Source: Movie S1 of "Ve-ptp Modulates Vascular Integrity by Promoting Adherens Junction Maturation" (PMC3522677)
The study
The authors inject zebrafish embryos at the 1-2 cell stage with morpholinos against ve-ptp, a gene for a transmembrane tyrosine phosphatase of endothelial cell junctions, and examine the blood vessels and circulation at 2 days post fertilization (dpf).

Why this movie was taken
It is the control for a companion movie of a ve-ptp morpholino-injected embryo. The embryo received a standard control morpholino (std-MO) with no target in zebrafish. It is alive, 2 dpf, anaesthetised with tricaine, and was raised in PTU to limit pigment. Single panel, transmitted light on a stereomicroscope, no fluorescent marker; whether the fish is wild-type AB or tg(fli1:EGFP) is not stated for this movie. Only the caudal region is shown, anterior to the left. The main axial vessels of the trunk and tail are the dorsal aorta and the caudal vein. There is no printed clock or scale bar; frame interval and pixel size are not given.

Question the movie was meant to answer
What is the state of the blood circulation in the caudal region of a control embryo at 2 dpf?

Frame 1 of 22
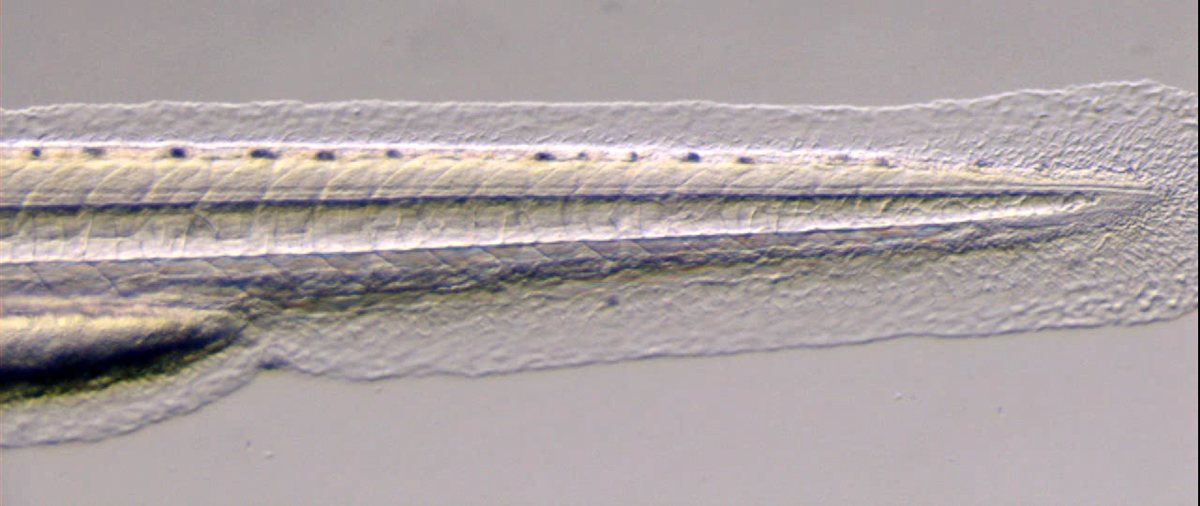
The tail of this 2 dpf embryo holds a closed vascular loop. The heart, out of view, drives erythrocytes tailward through the dorsal aorta just beneath the notochord. In the tail the blood turns into the caudal vein and runs back toward the trunk, while intersegmental vessels along the somite boundaries link the axial vessels to the dorsal side. At this age the venous limb is still a plexus, whose ventral channels are merging into the definitive caudal vein by about 60 hpf [PMC8318303]. Endothelial cells must hold their junctions and keep lumens open for this to work. In mouse, VE-PTP acts at those junctions on VE-cadherin and Tie2 [PMC12084045]. Because the control morpholino has no target, this embryo sets the baseline for circulation with Ve-ptp intact.

The body plan looks normal: a straight notochord, regular chevron somites, an intact fin fold, and a yolk extension ending at the vent. The few small melanophores along the back fit PTU treatment. A faint haemoglobin-like tint, probably erythrocytes, marks two strips: one just beneath the notochord and one ventral to a darker, coarse band of tissue. Both strips end well short of the notochord tip, roughly three quarters of the way from the vent, so the blood-filled loop probably turns there. I see no pooled blood or swelling, so there is no sign of gross haemorrhage or oedema here. A single frame cannot show flow; that needs erythrocytes shifting along the vessels between frames.

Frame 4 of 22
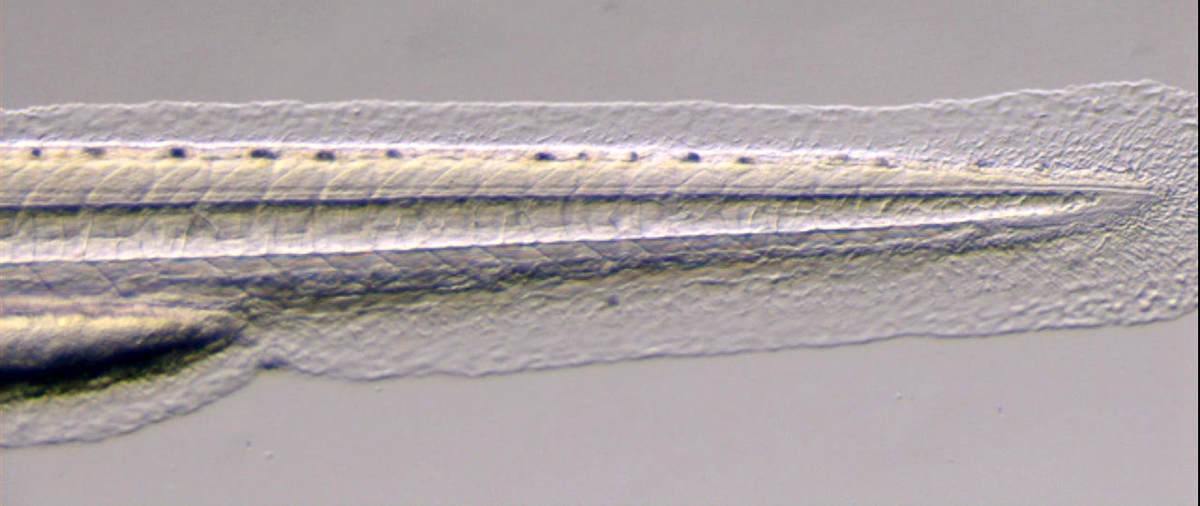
Blood is circulating in both limbs of the axial loop. Beneath the notochord, in the dorsal aorta, the fine pattern made by passing erythrocytes shifts toward the tail in every step from frame 1 to frame 4. Along the ventral strip, in the caudal vein, it shifts back toward the trunk. The change in the aortic strip is about three or more times that in the muscle above it, and the two streams meet in a tight turn well before the tail tip. Opposite shifts in adjoining strips argue against body movement or video noise, neither of which would follow the vessels.

Two slower paths also carry cells. A dark spot descends an intersegmental vessel just behind the vent, from dorsal at frame 1 to aortic level at frame 3, as expected of a vein draining the dorsal side. Between aorta and vein, a single cell, probably an erythrocyte in a plexus channel, creeps toward the trunk. The stillness of the muscle fits tricaine, which at standard doses silences neural sodium channels rather than muscle itself and largely spares the embryonic heart [PMC4121177]. The axial cells blur into streaks, so true speed and pulse remain open. No pooled blood or swelling has appeared.

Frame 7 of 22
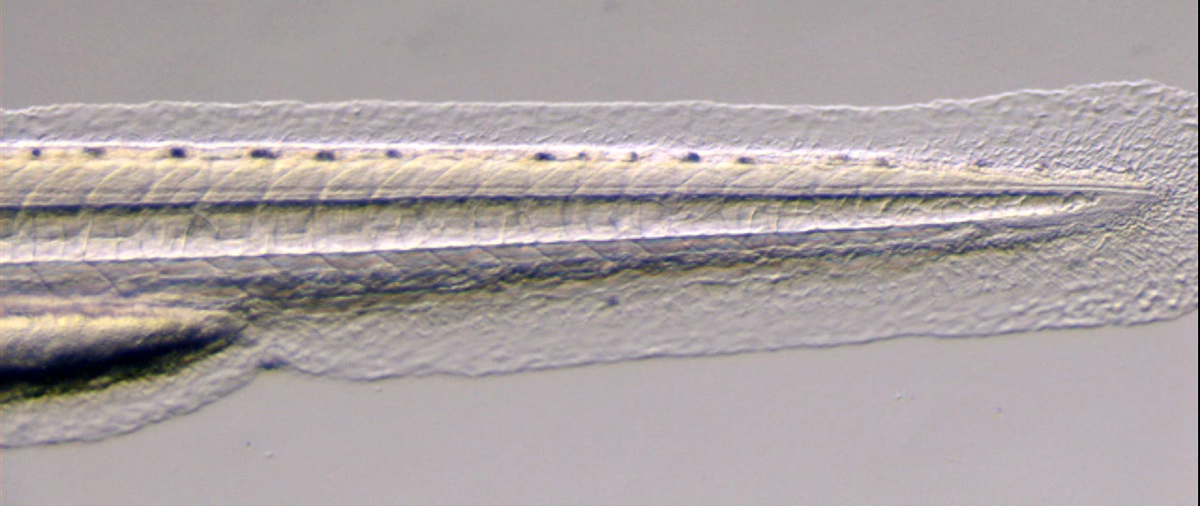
The axial circulation is in a steady state, with erythrocytes still running tailward in the dorsal aorta and trunkward in the caudal vein. The shifting pattern keeps these opposite directions from frame 4 to frame 6, while the somite boundaries and melanophores hold still. Frame 7 repeats frame 6, so its lack of change is not a pause in flow. The shift between frames differs along the vessel and from step to step, and individual cells in the fast streams cannot be matched.

The coarse, irregular tissue lies between these two strips. In other zebrafish work this region holds a venous plexus wrapped by stromal cells [PMC9977867], so fixed endothelial and stromal cells probably account for much of the texture, and it should not be read as stalled blood. It is not bloodless: a small blood-cell-like body moves slowly toward the trunk within it, far slower than the axial streams, as expected where flow divides into narrow side channels. The vascular band neither widens nor narrows, and no blood collects outside it, so nothing here suggests that blood is backing up or leaking.

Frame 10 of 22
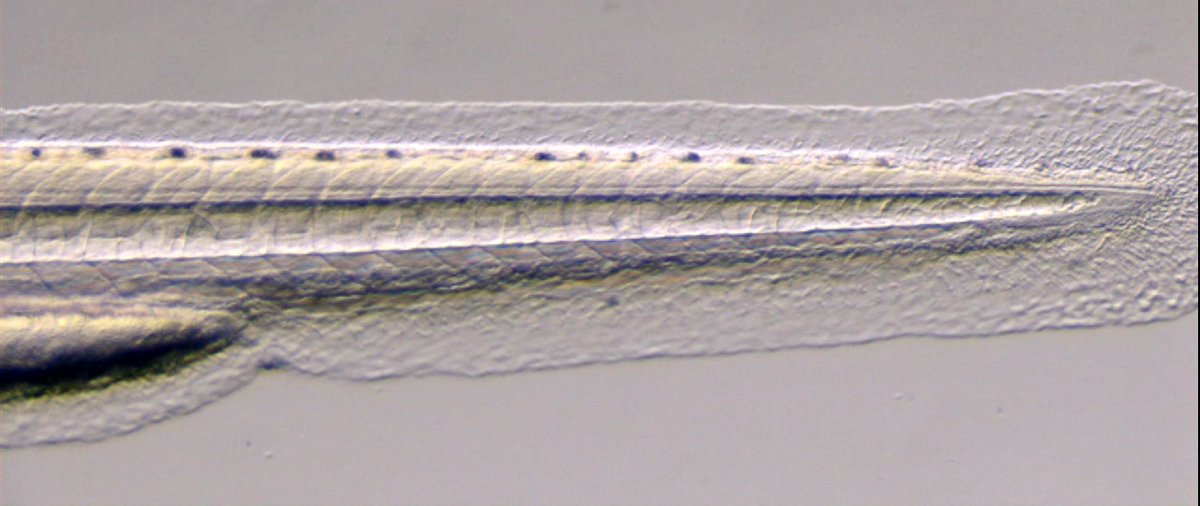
The tail circulation stays in a steady state, with blood passing tailward in the aorta and back along the caudal vein. The opposite shifts of the two streams persist from frame 7 to frame 10, though the venous shift is weak in the last step. Where the caudal vein continues forward above the yolk extension as the posterior cardinal vein, streaks also change from frame to frame without building up, but their direction cannot be read. The overlying somite boundaries, melanophores and yolk extension stay put, so the changes belong to cells moving within lumens of constant width. A heartbeat-linked rhythm is not established.

At least one intersegmental vessel is perfused. In the vessel just behind the vent, a dark cell-sized streak lies dorsally at frame 8 and further ventrally at frame 9, repeating the descent seen over the first three frames and again suggesting venous drainage. Small dark spots also change along the back, where the dorsal longitudinal vessel runs, so cells probably reach it too. Within the plexus the slow cell continues toward the trunk. There is still no blood outside the vessels and no swelling around them, so no gross loss of endothelial integrity is visible in this control.

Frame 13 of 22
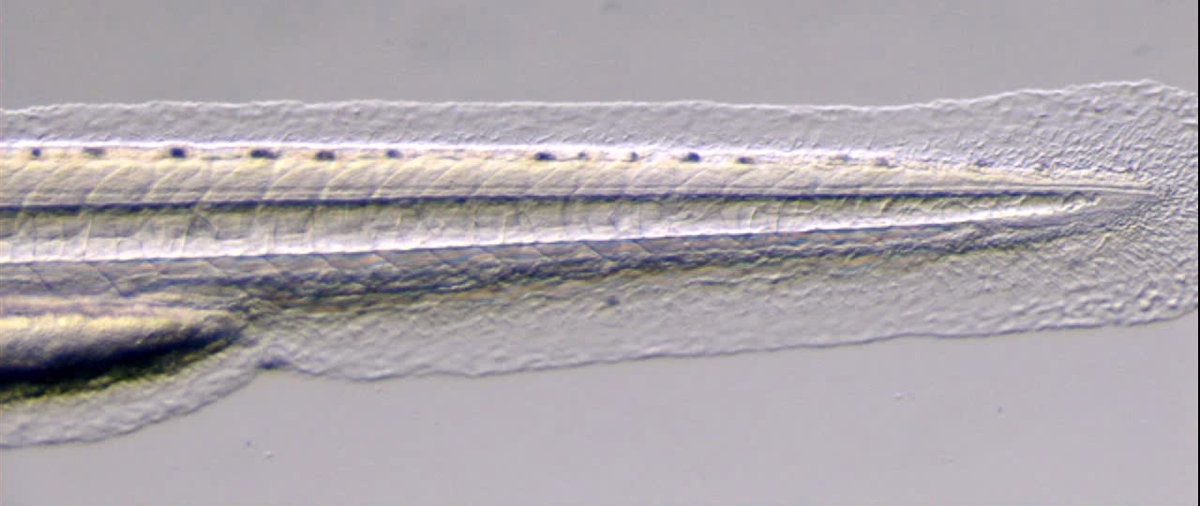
Both limbs of the loop still carry blood, with no visible change in the state of the circulation. From frame 10 to frame 12 the erythrocyte pattern shifts tailward in the strip just beneath the notochord and trunkward in the strip along the ventral edge of the vascular band. The notochord, myotome borders and melanophores stay fixed. Opposite motion in the positions of the dorsal aorta and caudal vein identifies the strips as arterial and venous. The whole image shifts in tint at frame 12, which cannot produce opposite movements. Frame 13 repeats frame 12, so it adds no information about flow.

The shift varies from step to step, so the sampling does not reveal a pulse. A stalled column should keep the same pattern, and a leak should leave blood that persists outside the vessels; neither is apparent. The slow cell in the plexus barely advances over this interval, while another cell-like spot sits farther tailward in the same region, which suggests brief holding in side channels rather than arrested axial flow. The endothelium therefore still seems to be holding the blood within its lumens, as expected with Ve-ptp untargeted.

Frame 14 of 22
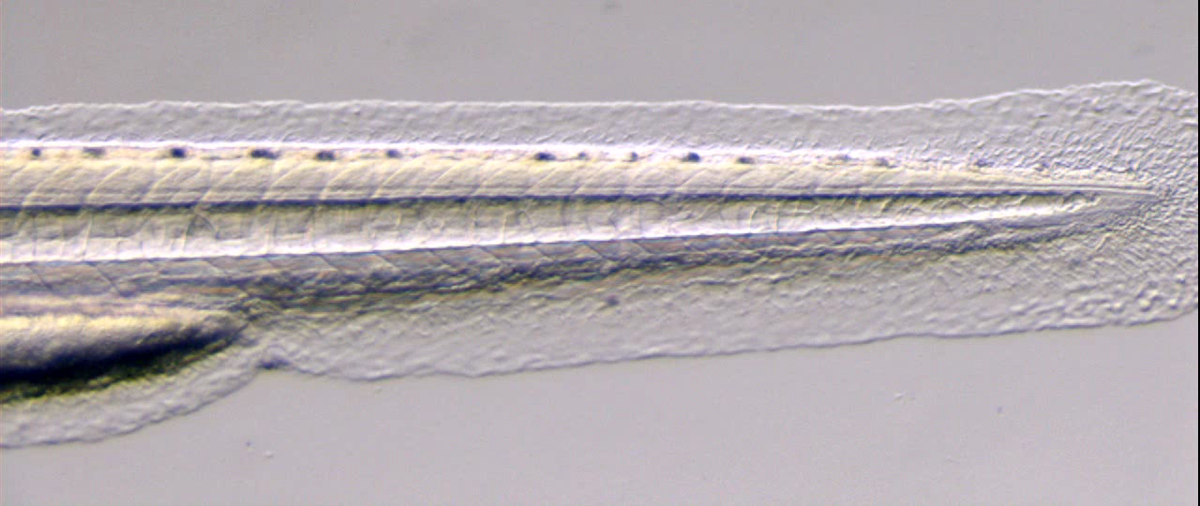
Erythrocytes keep passing through the axial vessels, and the circulation has not changed state. In this single-frame step, a short lengthwise streak with a haemoglobin-like tint shows up just dorsal to the end of the yolk extension, about where the caudal vein continues into the posterior cardinal vein. The neighbouring myotome borders, melanophores and yolk extension stay in place. A small group of erythrocytes crossing that stretch of vein would produce such a streak, but one appearance gives neither direction nor speed.

The whole image also brightens over this step, so weak overall changes in tint should not be read as vessels emptying. The streak differs, because it stands out against its immediate surroundings. Elsewhere the pattern still shifts tailward in the aorta and trunkward in the caudal vein, though less clearly than before. In the plexus, a cell-like spot now lies nearer the trunk, probably the more tailward of the two seen in the preceding frames. The vascular band keeps its width, and no blood collects outside it.

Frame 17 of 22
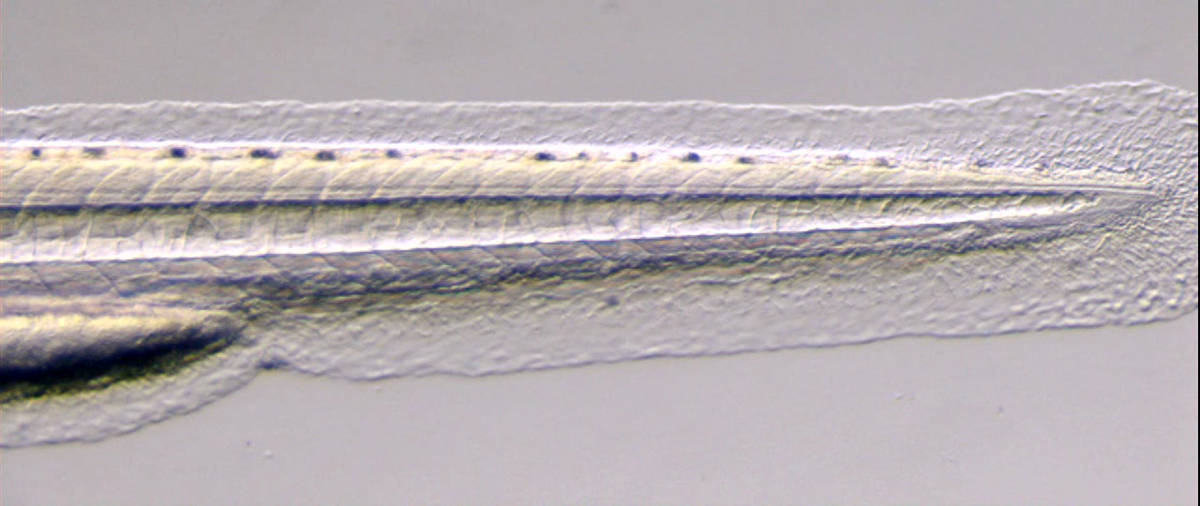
Blood continues to pass through the axial loop, with no change in the state of the circulation. The haemoglobin-tinted streak in the vein just dorsal to the end of the yolk extension is still present at frame 15, which repeats frame 14. It is mostly gone by frame 16 and absent as a distinct streak by frame 17. Such a short stay suits a small group of erythrocytes carried on rather than a stalled clump or an extravascular deposit, which should persist. Image colour is nearly constant over these frames, so flicker does not explain the loss.

The step from frame 15 to frame 16 gives only a weak directional signal, but by frame 17 the aortic pattern again shifts tailward, with a weak trunkward shift in the vein. Pulse stays unresolved. The coarse tissue between the two keeps its overall pattern, as fixed plexus and stroma should, while a small blood-cell-like spot moves through it toward the trunk. No blood pools outside the vessels, so the endothelial barrier shows no gross failure in this control.

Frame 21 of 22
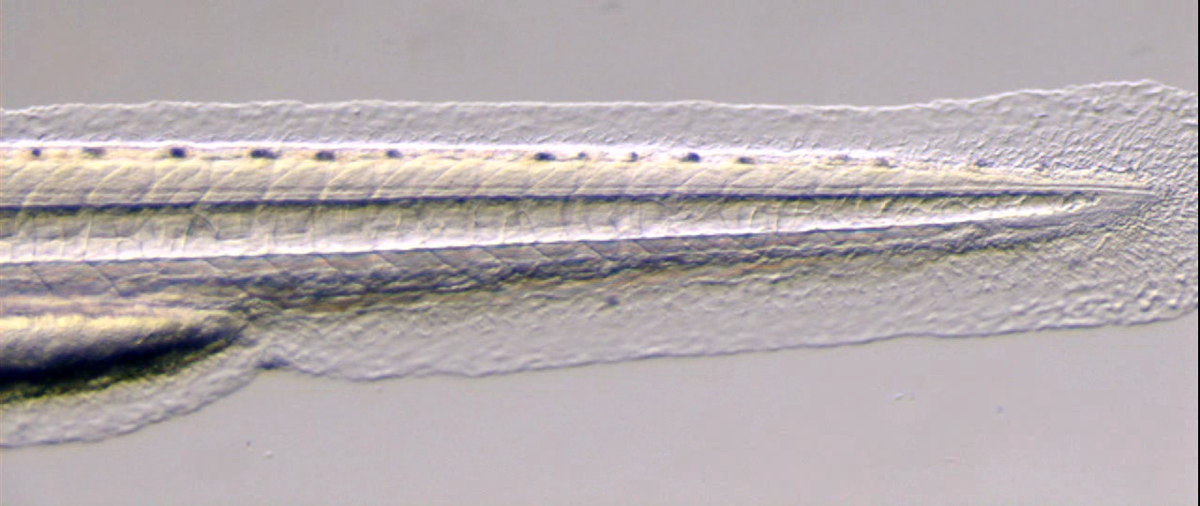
Blood keeps flowing in both limbs of the loop, with no change in the state of the circulation. The erythrocyte pattern shifts tailward in the dorsal aorta and trunkward in the caudal vein from frame 17 to frame 19. Frame 20 repeats frame 19, and the same opposite directions resume by frame 21. This is replacement of cells within fixed lumens, since the muscle and notochord stay still.

By frame 21 a haemoglobin-like tint looks stronger along the ventral edge of the vascular band behind the vent, where the vein runs. It accompanies a shift in overall image tint, so a video colour change explains its timing better than a surge of blood; the evidence for flow is the moving pattern, not the tint. In the plexus between the two vessels, a small blood-cell-like spot moves a little farther toward the trunk from frame 18 to frame 19, still much more slowly than the axial streams. Pulse remains unresolved. The band keeps its width and no blood collects outside it, so the endothelium shows no gross leak.

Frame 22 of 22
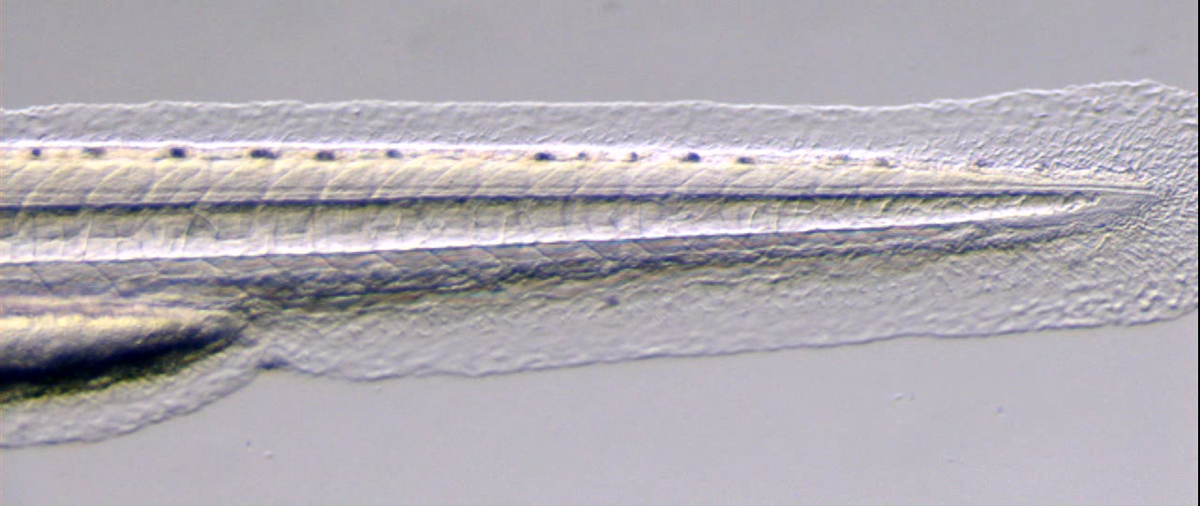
The circulation shows no visible change of state in this last step, and the vessels remain intact with no sign of failure. Erythrocyte patterns still shift tailward in the aorta and trunkward in the vein, less clearly than in the early frames. The haemoglobin-like tint along the caudal vein weakens as the whole image shifts in colour, so this is better read as video flicker than as vessels emptying. The myotome borders and yolk extension keep their places.

Across the movie, the control tail keeps a vascular band of constant width, with no pooled blood or swelling, as expected if endothelial junctions hold with Ve-ptp untargeted. Flow is active in both main axial vessels, out along the aorta and back along the vein, and it neither stops nor reverses. At least one intersegmental vessel carried cells, and a few cells moved slowly through the venous plexus without gathering into clumps. True speed and pulse remain unresolved, because the frame interval is unknown and the fast cells cannot be matched one by one.

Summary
The tail carries a closed loop: the dorsal aorta brings blood tailward beneath the notochord, and the caudal vein returns it along the ventral edge of the vascular band. The blood-filled loop turns about three quarters of the way from the vent to the notochord tip. The heart supplies the pressure, while endothelial junctions keep blood inside the lumens. In mouse, VE-PTP regulates those junctions through VE-cadherin and Tie2 [PMC12084045]; here Ve-ptp is untargeted.

Circulation stayed in one steady state from frame 1 to frame 22; real times are unknown. The notochord, somites, melanophores and fin fold did not move, as expected under tricaine, and the vascular band kept its width. The pattern of passing erythrocytes shifted tailward in the aorta and trunkward in the caudal vein throughout, most clearly in frames 1 to 12. Frames 7, 13, 15 and 20 repeat the frame before, so they are not pauses. A cell-sized streak descended an intersegmental vessel just behind the vent over frames 1 to 3, and again at frames 8 and 9. Isolated cells crept toward the trunk through the plexus between aorta and vein. A short venous streak above the yolk extension appeared at frame 14 and was mostly gone by 16. Overall image tint shifted at frames 12, 21 and 22, and brightness rose at frame 14; tint alone is therefore poor evidence of flow. No blood pooled outside the vessels and no swelling developed.

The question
The movie answers the question: circulation in the caudal region of this control is active, continuous and normal in course, with blood flowing in both the dorsal aorta and the caudal vein. The support is motion confined to the two vessels and opposite in direction, while muscle, notochord and fin fold show no such shift. Intersegmental flow is present in at least one vessel, probably a vein.

Speed and pulse are unresolved, because the frame interval is unknown and fast cells cannot be matched individually. The direction in the posterior cardinal vein above the yolk extension is also unclear. Gross haemorrhage, pooling and oedema are absent throughout, and no blood-cell clumps are seen in the plexus. The companion ve-ptp morphant, by contrast, shows clusters of blood cells in its caudal vein plexus. One control and one morphant cannot show the cause of that difference.

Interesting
1. The tissue between the aorta and the ventral vein keeps a coarse texture, yet isolated cells move slowly through it. It is probably venous plexus and stroma of the forming caudal haematopoietic tissue. I am fairly sure of the site, but not of the cell types: they could be erythrocytes held up in side channels or other blood cells. Imaging gata1 with kdrl and cd41 or runx1 reporters would separate these and show whether progenitors lodge there.

2. Fine striations fan through the fin fold around the tail tip. They are probably actinotrichia, the collagenous fibrils that stiffen the larval fin, possibly with aligned mesenchyme. I am fairly sure of the pattern and less sure of its composition. Collagen II staining or second-harmonic imaging would test this.

3. A small dark spot stays fixed in the ventral fin fold, just below the vascular band behind the vent. It could be an isolated melanophore, another stationary cell or adhering debris. My confidence in any identity is low. High-magnification imaging with a mitfa or macrophage reporter (mpeg1) could separate these, and gentle washing would test for debris.

